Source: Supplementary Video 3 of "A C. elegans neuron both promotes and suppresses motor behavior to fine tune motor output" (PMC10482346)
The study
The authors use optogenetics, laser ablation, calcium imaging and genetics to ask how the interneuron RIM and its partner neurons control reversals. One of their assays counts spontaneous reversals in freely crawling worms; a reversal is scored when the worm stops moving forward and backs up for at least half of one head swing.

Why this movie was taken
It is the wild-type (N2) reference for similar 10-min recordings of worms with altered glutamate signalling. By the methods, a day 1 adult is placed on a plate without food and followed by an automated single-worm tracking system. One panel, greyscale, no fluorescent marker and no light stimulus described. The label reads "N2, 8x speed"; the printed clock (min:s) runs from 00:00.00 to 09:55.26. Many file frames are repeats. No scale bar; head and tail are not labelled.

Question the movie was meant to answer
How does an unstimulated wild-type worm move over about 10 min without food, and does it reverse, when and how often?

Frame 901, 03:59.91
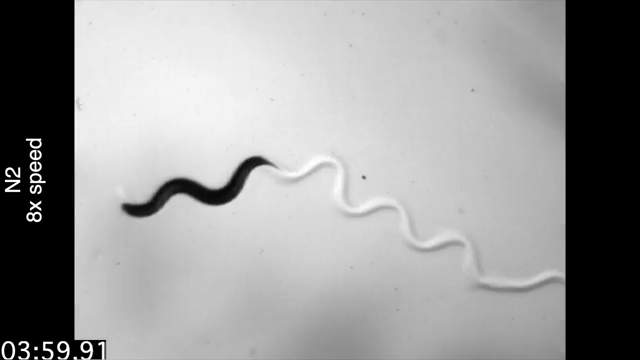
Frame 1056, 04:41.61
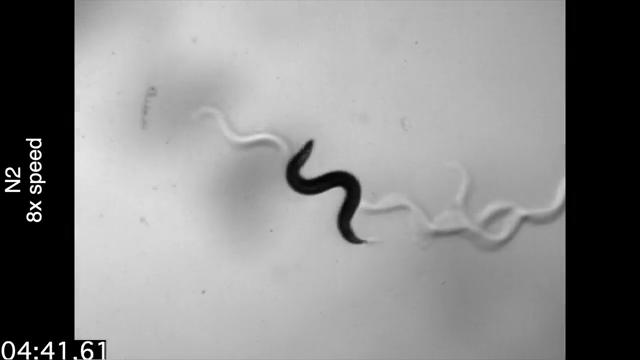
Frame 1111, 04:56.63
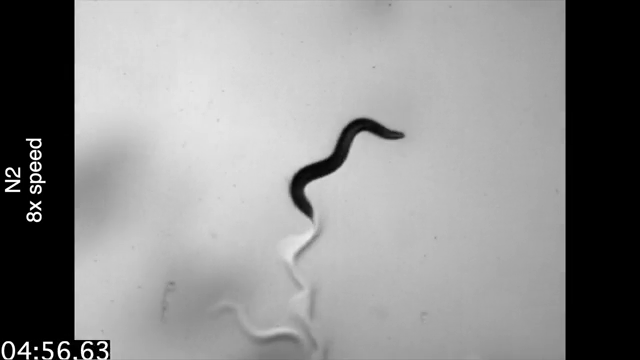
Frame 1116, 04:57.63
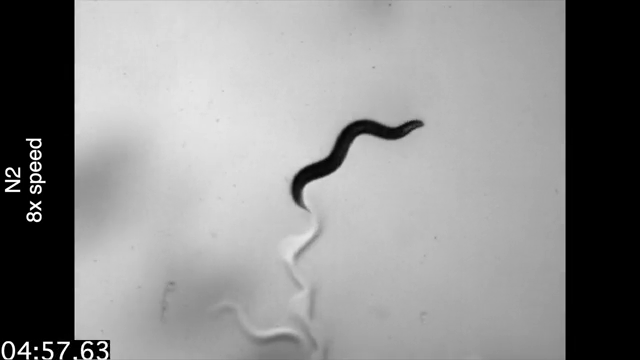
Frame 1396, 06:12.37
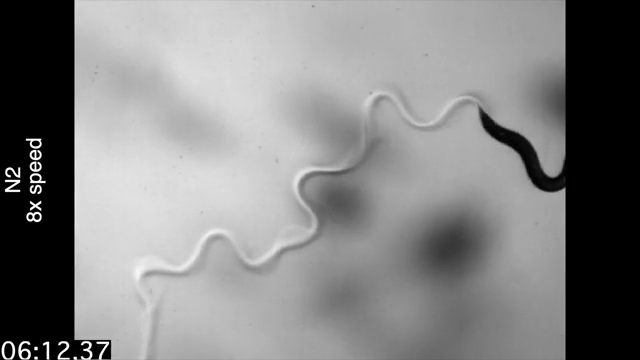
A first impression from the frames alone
The worm comes back and crosses its own track from about six minutes earlier. Seen: the older groove crossed at 09:35 (frames 2167 and 2191) has the same sequence as the 03:40-04:00 track (frames 829, 893): descending waves, one unusual nearly straight stretch, a small bump, then more descending waves. A dark speck sits at nearly the same offset from the start of the straight stretch in frames 893 and 2167. The earlier notes mention older grooves but do not identify them. Inference: after a path of tens of body lengths the worm has closed a loop, so its net displacement over these six minutes is about zero at the crossing. Counting reversals alone, or calling the 05:40-07:03 and 09:04-09:53 runs partial dispersal, misses this. The worm passes over its old groove without reversing, so an aged self-track is not enough to trigger a reversal.

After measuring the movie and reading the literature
Wandering worm crosses its own six-minute-old track
One wild-type worm crawling without food wandered about 26 body lengths, came back to a place it had been six minutes earlier, and crawled across its own old groove without backing up, which chance wandering alone can explain.

The test that would settle whether such returns are special, many wild-type worms, cannot be run: the paper has one wild-type movie. What follows is one event in one animal.

The first reader suspected that the groove crossed near 09:35 was the worm's own track from six minutes earlier. It is. I registered successive frames with the worm masked out. Summed stage moves predict where the old groove should reappear, and direct matching of early and late frames agrees within 3 pixels per axis in 24 of 25 pairs; the failed pair had an ambiguous peak. Specks away from the grooves agree independently: 16 coincide, against at most 2 in 308 shifted controls.

The loop took 361 s. The worm crawled about 26 body lengths and was never more than 5.6 from the crossing point. Zero net displacement at a crossing follows by definition; over the whole movie the animal still ended about 9 body lengths from its early position.

Chance is enough to explain it. Paths shuffled from this worm's own steps and turns cross themselves after more than 300 s in 21-25% of cases. Shuffles from the RIM::eat-4(RNAi) and avr-14 movies give 20-30%, although neither worm closed such a loop. None of the three other movies shows a crossing after more than 300 s; both reliable ones show shorter ones (60-130 s). The rescue movie registers too poorly to count. This worm turned clockwise in 11 of 15 long forward runs, but that is not significant (p = 0.12) and the other movies lean the other way.

The worm crossed the old groove while moving forward, without reversing or following it. This shows only that an old self-track does not always trigger a reversal. At 69% of forward-moving instants no candidate reversal began within 10 s anyway, and the four head contacts with grooves older than a minute split two and two. Whether old tracks change reversal probability is untested, as is any cause of the return.

The source paper uses these recordings for reversal counts. I found no path or self-crossing in its text passages, its five main figures, Figure S4 or the supplementary text. The nearest work opened, PMC3818405, reports directional and non-directional off-food N2 paths tested against random-walk and mirror-turn models. What is left as new is a single dated self-crossing of the kind a random walk predicts: real, ordinary, of low interest.

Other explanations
1. Another worm's groove or a look-alike stretch: under 1%; excluded by 24 of 25 pairs and by specks. 
2. Registration error: under 1%; direct matching agrees with dead reckoning. 
3. A clockwise run bias helped close the loop: about 15% as a contributor. For: 11 of 15 forward runs of at least 10 s turned clockwise; gentle turns sum to -1.6 revolutions between 215 and 576 s. Against: sign test p = 0.12; randomising turn signs by block leaves the surrogate crossing rate at 21-23%; movies 4, 5 and 6 give +0.1, +0.4 and +1.4 revolutions, the opposite sign. 
4. The worm senses its own track or place and steers home: about 2%. Against: it crossed the groove, did not follow it, and moved on. No test of sensing was possible.

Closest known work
Nearest: PMC3818405 (opened in passages). Same: N2 off food, paths compared with random-walk and mirror-turn surrogates; directional and non-directional paths both occur; heading correlation mostly under 3 minutes. Differs: about 1 hour, large plates; self-crossing not discussed in the passages read. What is left as new is only one dated self-crossing. 
PMC4358340 (opened in passages). Same: turn-rich local search near the start, then wider search. Differs: no returns to an old groove. 
PMC3391229 (opened in passages). Same: trails on agar as a record of the path. Differs: models curvature, not revisits. 
PMC12310198 (abstract only). Same: a chance account of off-food search. Differs: about reorientation rate.

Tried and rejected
Head contact with grooves older than 60 s as a reversal trigger: 4 episodes, 2 with a candidate reversal (528.5 s; 540.3 s, probably spurious beside a coiled posture), 2 without (561 and 571 s); too few to test, and the first two lie in the patch the worm had been turning in. Clockwise bias: p = 0.12 and not shared. Head identity was assigned by majority forward motion, so stretches around coiled turns are uncertain and the 18 candidate reversals include doubtful ones. At frames 1389-1425 the mask caught a dark blob, and the centroid was interpolated. Side note, by eye only: Video 4 seems to enter a textured area resembling a bacterial lawn, which limits it as a no-food comparison.

